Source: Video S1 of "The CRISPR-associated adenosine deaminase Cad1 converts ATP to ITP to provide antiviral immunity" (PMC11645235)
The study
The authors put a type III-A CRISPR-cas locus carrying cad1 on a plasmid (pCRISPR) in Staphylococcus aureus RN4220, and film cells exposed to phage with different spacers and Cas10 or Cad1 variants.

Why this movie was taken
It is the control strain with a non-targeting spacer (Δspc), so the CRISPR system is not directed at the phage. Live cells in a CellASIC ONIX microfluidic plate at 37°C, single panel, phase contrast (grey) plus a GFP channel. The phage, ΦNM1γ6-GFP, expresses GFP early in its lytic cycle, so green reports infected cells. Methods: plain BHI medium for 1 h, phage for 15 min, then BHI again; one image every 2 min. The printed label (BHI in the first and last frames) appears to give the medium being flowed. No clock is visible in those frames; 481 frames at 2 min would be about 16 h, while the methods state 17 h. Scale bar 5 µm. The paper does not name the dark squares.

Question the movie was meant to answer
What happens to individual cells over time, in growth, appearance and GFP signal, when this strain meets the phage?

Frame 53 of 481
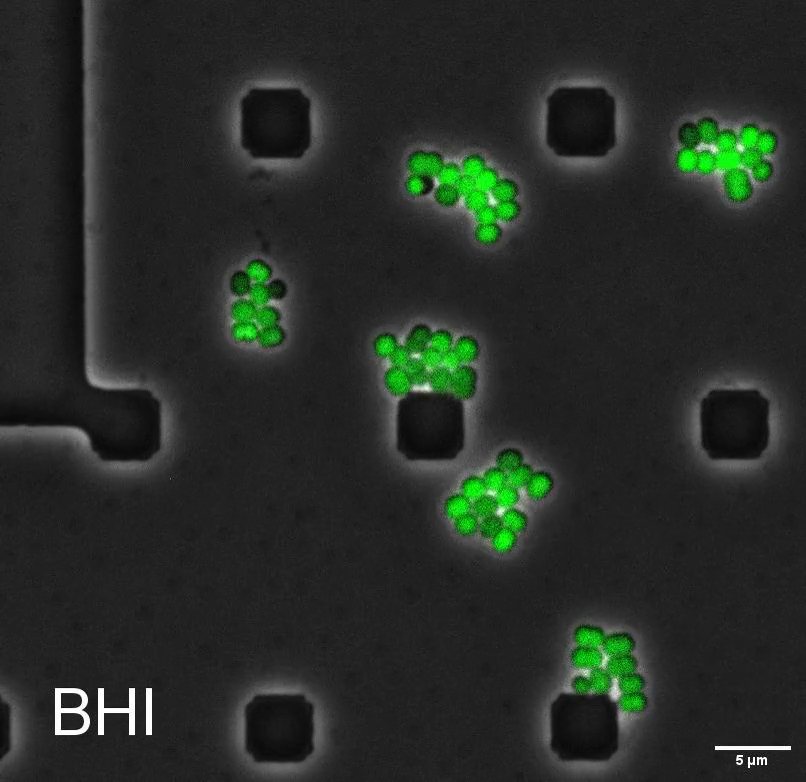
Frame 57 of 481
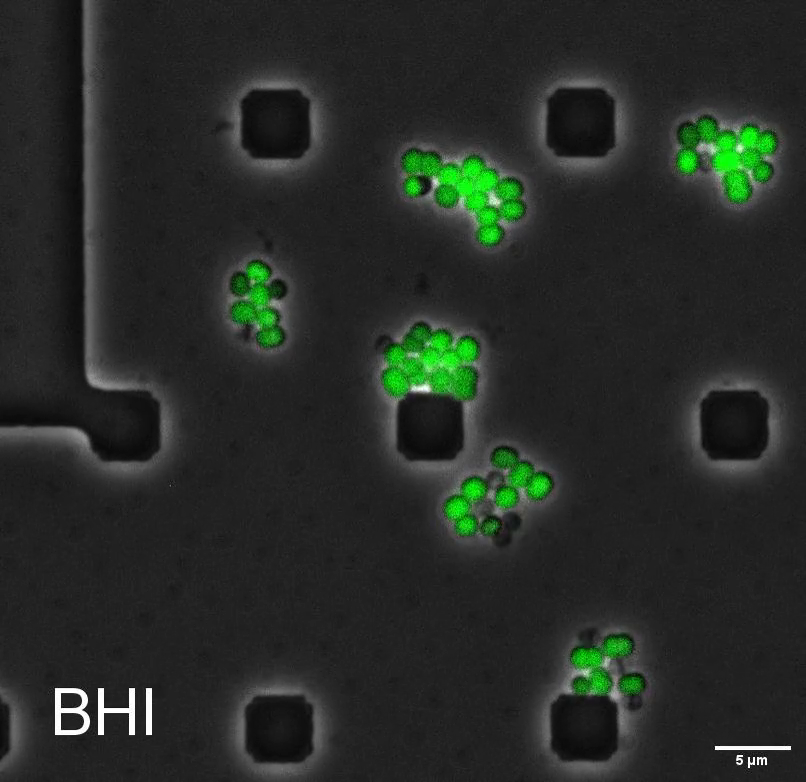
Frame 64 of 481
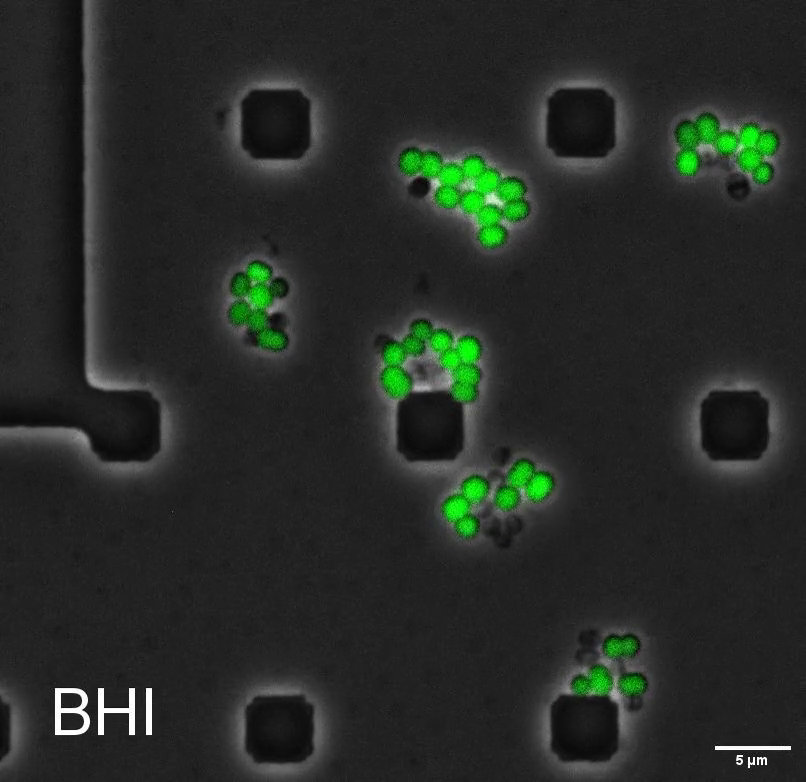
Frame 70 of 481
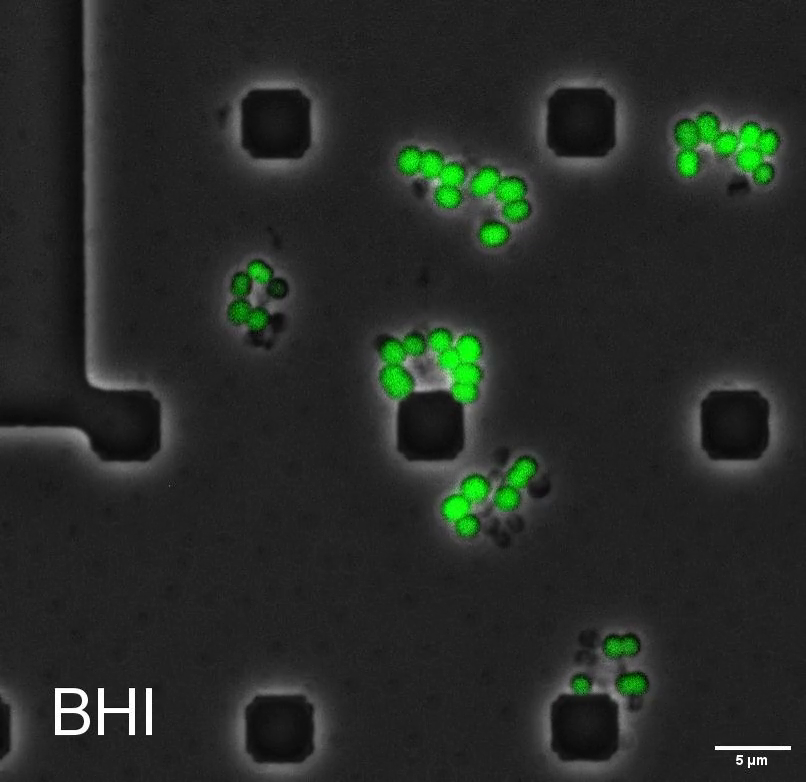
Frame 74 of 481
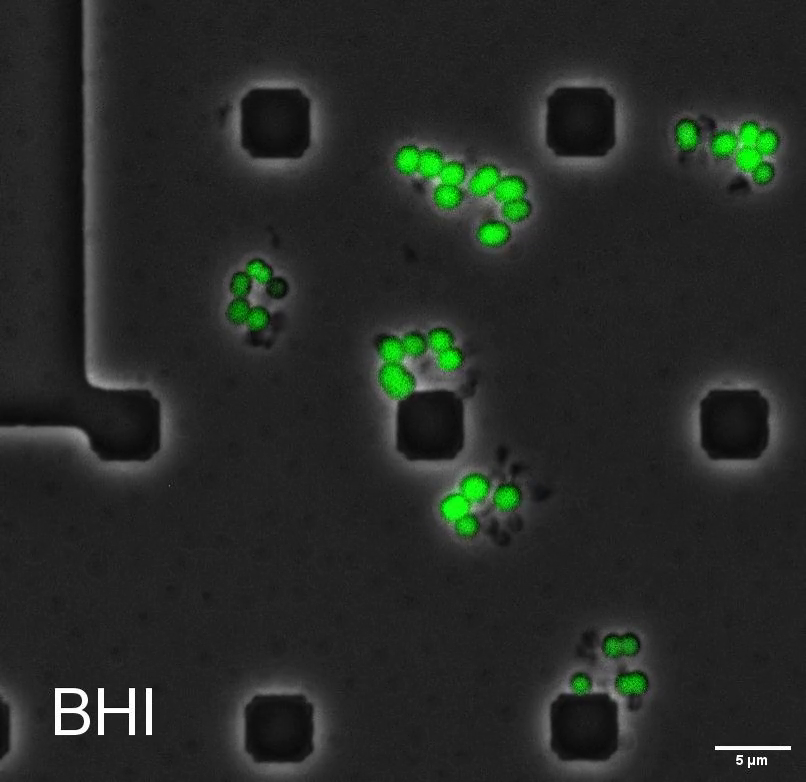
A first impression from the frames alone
Lysing cells lose phase density and GFP in two opposite orders. Seen: some early cells turn paler while still holding bright GFP one frame before bursting (wall-side cell at frame 53, gone by 55-57; similar cells near 69 and 73). Others lose GFP first and remain as a round, phase-dark, GFP-free body that collapses minutes later (zigzag around 64 and 90, below-support at 70, support cell near 222, far cells near 290-302). The second order dominates among late deaths. Established: holin opens the membrane, endolysin then cuts the wall, and GFP (about 27 kDa) can escape only through large lesions. Inference: cells may fail by more than one route. In one, the envelope swells or admits water before proteins escape. In the other, membrane lesions release soluble protein while wall and dense contents hold. A single holin-endolysin sequence does not easily explain both orders at 2-minute sampling.

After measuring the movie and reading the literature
Some infected cells shrink just before bursting
About a fifth of the phage-killed Staphylococcus cells that could be measured were caught shrunken and pale, still holding green protein, in the last image before they lost it, and others left a dark body after the protein had gone, which need not mean two opposite orders of death.

When phage bursts a bacterium, two things vanish: soluble protein, shown here by GFP, and the dense contents seen in phase contrast. The first reader saw them go in two opposite orders. What cannot be tested here comes first: imaging every 2 min, with no membrane dye or lysis mutants, cannot show the cause or the order within seconds.

Both appearances exist. In the control movie 13 of 62 dying cells turned pale in the last green frame, and 14 of 62 left a dark body after GFP vanished.

The pale cells are not simply losing density. Paling together with a fall in radius above 5% occurs in 8 of 61 measurable cells and in none of 183 control steps. Registered movies MMC5 (10 of 34) and MMC6 (6 of 18) repeat it: 24 of 113 against 0 of 338 in all. Among the 10 such cells without saturated pixels, core GFP rose in 8 and fell in 2, so some may already leak. The coupling is loose: in the control movie 5 cells paled without shrinking that much and 5 shrank without paling. A phase-contrast model allows a contracted, denser cell to look paler, though only weakly at one of two settings.

The dark bodies have lost density as well. In 7 of 7 isolated ones with a measurable halo, 79-90% of the halo loss came in the same interval as GFP loss. Dark bodies follow 10 of 13 late deaths and 4 of 49 earlier ones, but late cells are also less crowded; split by crowding, the difference is not significant (P=0.25 and 0.20). Two bodies lasting one frame could reflect a gap between exposures.

I therefore prefer, at about 60%, one sequence: contraction, a lesion releasing protein, then emptying of the remnant at a variable speed. One MMC5 cell shows pale then dark. Against it, none of 13 late deaths shows contraction, and another MMC5 cell stays pale after losing GFP. Two real fates remain at about 30%, helped by E. coli 'leakers' and 'bursters' under osmotic shock. Turgor loss through holin lesions is inference; a stage of about 25 s assumes that every cell passes through it.

The paper says only that cells turn green and lyse; Fig. 7E samples five time points and Fig. S7 shows maps and plaques. GFP loss with a dark body kept is known in E. coli. What is left as new is the contraction before release in phage-infected S. aureus, in the three movies measured. Imaging at 1-5 s with a membrane-potential dye would decide.

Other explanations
1. Two real fates: ~30%. For: dark bodies 10/13 late against 4/49 early; no contracted stage in 13 late deaths; E. coli has 'leakers' and 'bursters', and GFP can leave through a small perforation. Against: the early-late contrast is not significant once crowding is matched, and the halo falls with GFP in both.
2. Reader's route 1, swelling or water entry first: ~3%. Pale cells mostly shrink (8/13 by >5%; only one grew); core GFP rose in 8 of 10 unsaturated contracted cells.
3. Focus or rotation: ~4%. No control step has both changes (0/338); three movies agree.
4. Overlay, compression or saturation: ~3%. It blurs GFP in 14 of 24 contracted cells but not in the 10 unsaturated ones.
5. Gap between phase and GFP exposures: can explain one-frame dark bodies (f146, f222), not those lasting many frames (f153, f290, f302). Channel order was not found in the methods passages read.

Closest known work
PMC3869158 (opened, passages), nearest for the dark bodies: hypo-osmotically shocked E. coli lacking mechanosensitive channels lose GFP over 10-20 s yet stay phase dark; 'leakers' and protein-depleted 'bursters' are told apart. Same: GFP lost before the dense body, mixed fates. Differs: osmotic shock, Gram-negative, no phage; no pre-lytic contraction in the passages read. That paper reads phase-dark as proteins retained; here most of the halo goes too.
PMC10865782 (opened, passages): lambda lysis leaves less refractile ghosts; proton-motive force is lost ~19 +/- 6 s before lysis. No cytosolic GFP order.
PMC12162936 (opened, passages): T4 holin in a CellASIC plate; holin-GFP, cells round up.
PMC5589764 (search result only): prophage endolysin makes wall holes in B. subtilis.
Left as new: contraction with retained GFP in the last frame before release in phage-infected S. aureus.

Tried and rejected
First disc measurement could not separate paling from a lost neighbour; replaced by edge tracking with control steps. Two optical models had the wrong ring sign (corrected in 26). First event search in MMC5 and MMC6 was dominated by stage jumps; a check failed; redone registered (34). 'Paling means density loss' not supported. Brightening of GFP before lysis as a general rule rejected (median last step equals controls, P=0.84). 'Late deaths favour dark bodies' kept only as a raw count: not significant after splitting by crowding. My earlier statement that all 13 pale cells shrink was too wide; 8 do by >5%.

